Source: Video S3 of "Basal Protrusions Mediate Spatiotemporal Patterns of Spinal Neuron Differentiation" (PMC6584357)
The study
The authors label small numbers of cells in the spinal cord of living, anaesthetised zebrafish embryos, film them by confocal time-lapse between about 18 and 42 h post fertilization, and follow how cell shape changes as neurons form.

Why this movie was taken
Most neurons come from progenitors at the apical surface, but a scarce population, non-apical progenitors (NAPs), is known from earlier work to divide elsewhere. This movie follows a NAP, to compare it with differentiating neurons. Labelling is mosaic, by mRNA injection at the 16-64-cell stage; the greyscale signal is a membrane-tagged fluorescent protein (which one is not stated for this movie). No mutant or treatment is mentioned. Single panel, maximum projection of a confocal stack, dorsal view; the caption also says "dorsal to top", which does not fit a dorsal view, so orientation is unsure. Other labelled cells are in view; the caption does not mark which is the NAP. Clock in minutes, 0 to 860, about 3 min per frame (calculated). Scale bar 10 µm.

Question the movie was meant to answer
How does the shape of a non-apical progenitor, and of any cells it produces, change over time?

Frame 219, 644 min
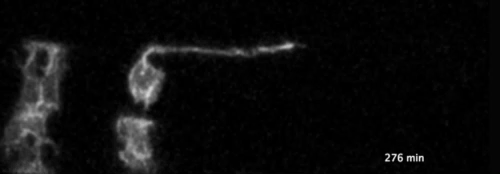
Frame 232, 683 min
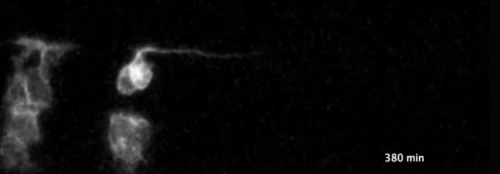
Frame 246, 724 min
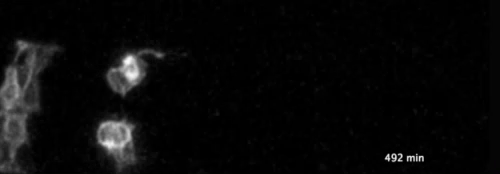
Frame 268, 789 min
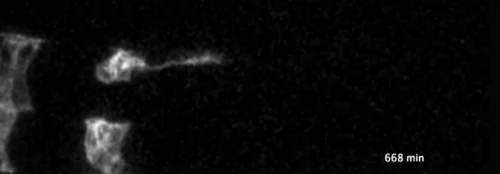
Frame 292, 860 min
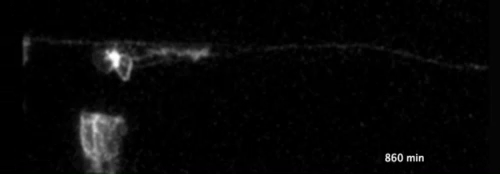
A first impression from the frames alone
Born-detached daughters repeatedly extend a process toward the midline and retract it before or during early axon growth. After the NAP divides off the midline, a pointed process grows from the daughter pair toward the apical surface at 460, 604-612 and 652-660 min on the movie's clock, then disappears within about one or two 8-min frames. At 660 min it is several micrometres long and stops short of the opposite pair's apical ends, while an axon-like process is already extending. Cells whose mother had already withdrawn its apical stalk may thus briefly rebuild an apically directed process. This could be leftover apicobasal polarity, a failed reattachment, or sampling of Notch ligand or adhesion on midline progenitors. The shape is seen; the function is a guess.

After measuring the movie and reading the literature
Detached newborn neurons briefly reach back toward midline
After one spinal-cord progenitor let go of the midline and divided into two neurons, the pair pushed back toward the midline three times, twice as a thin spike and once as a broad taper, and withdrew within about 8 to 16 minutes each time; a separately filmed mutant neuron did something similar.

What could not be tested comes first. There is one membrane-labelled spinal NAP pair, seen in projection every 8 min, with no marker for apical proteins or centrosome. Cause, contact and function are therefore open.

A non-apical progenitor (NAP) lets go of the midline and divides at about 372 min. Its two daughters are smooth on the midline side for about an hour. They then reach toward the midline three times: a 2.5 um spike at 460 min, a 3 um spike at 612, and a broad 7 um advance at 652-660, each gone one frame after its peak or reduced to a nub. The opposing cells stay still, and each reach stops about 3 um short of them. At two of three thresholds these are the only clear events. At the lowest threshold the first spike is lost and left-flank extensions of similar size appear, so the midline bias is moderate evidence only. The third event fails the thin-spike measure at threshold 30 and may be a change in soma shape.

Elsewhere, 1 of 5 movies gives a clear repeat. A lamc1-mutant neuron, not a NAP daughter, withdraws its apical process and then extends a new one to 7.6, 9.3 and 6.7 um at 405, 435 and 480 min, the last beside a growth cone. Its round phase was not bare; short filopodia pointed several ways. A wild-type neuron shows midline-side filopodia after detachment that fade as the axon grows, which agrees with the authors rather than with overlap. So the behaviour is not special to cells born detached.

Most of this is known. The source paper states that detached cell bodies are rich in filopodia before axon formation and draws them pointing apically. Its figure of this NAP skips the three events, Figure 4 and Figure S1 do not address them, and the mutant figure skips the re-extension. A follow-up study in the same neurons reports transient protrusions in many directions after detachment, later confined to the baso-ventral side before the axon. What is left is small: the cells are NAP daughters, and 2 of 3 events here, with 1 of 3 peaks in the mutant, overlap early axon growth instead of ending before it.

The best reading is the known exploratory spell of newly detached neurons, sometimes midline-biased and running on into early axon growth. Lasting apicobasal polarity is an inference. Re-attachment and Notch sampling have no evidence for or against.

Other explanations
1. Soma tilt or shape change in projection (15% for all; about 40% for event 3). For: at 652-660 min area rises 1323 to 1674 px and both outlines change; event 3 fails the spike measure; the soma nears the midline at 412-420 with no spike. Against: narrow spikes at 460 and 612.
2. Undirected exploratory filopodia (45%, overlaps the best explanation; differs only on midline bias). For: the NAP has filopodia on several sides before mitosis; PMC9638849 reports many directions at first; left-flank extensions at threshold 20. Against: left flank quiet at thresholds 30 and 45; lamc1 re-extension strongly one-sided at 405 and 435 min. The axon side could not be scored.
3. Neighbouring cell or fibre (5%). Against: continuous with the daughter, dark surround; the late fibre is basal.
4. Drift, splice, display (3%). Against: reference fixed, no repeated frames.
5. Never-withdrawn apical process (3%). Against: no extension at 364-444 min.
6. Re-attachment or Notch sampling: cannot tell.

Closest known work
NEAREST: PMC9638849 (EMBO Rep 2022, passages opened). Zebrafish spinal neurons, just after apical detachment, extend small transient protrusions and filopodia, in many directions at first, then restricted to a baso-ventral position before the axon. Same: timing and transience. Differs: it reports restriction away from the apical side before the axon; here midline-side protrusions persist beyond first axon growth, in NAP daughters.
PMC6584357 (source, opened): apically directed filopodia on detached cell bodies, said to diminish before axon formation.
PMC5356445 (passages opened): spinal NAPs divide without apical attachment and give two neurons; passages read do not mention midline processes in daughters.
PMC2398773 (passages opened): in mouse cortex one neuron born basally migrates apically for a while; 22 of 71 Tis21-positive mitotic basal progenitors keep a process remnant up to 5 um, without apical markers.
PMC1636330, PMC3087191, PMC4231986: abstracts only.
LEFT AS NEW: NAP daughters as the cells, and midline-side extension overlapping early axon growth.

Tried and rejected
Counting thin protrusions in all directions: rejected, the axon, old basal protrusion and fibre dominate the other sides.
Left flank as direction control: holds at thresholds 30 and 45, not at 20.
Integrated intensity against tilt: inconclusive.
mmc3: wrong view. mmc6: midline-facing points at about 93-189 min and a thread at 111 min, but coarse cytoplasmic label.
Special to cells born detached: rejected, since non-NAP neurons do it.
First script failed on a missing module.

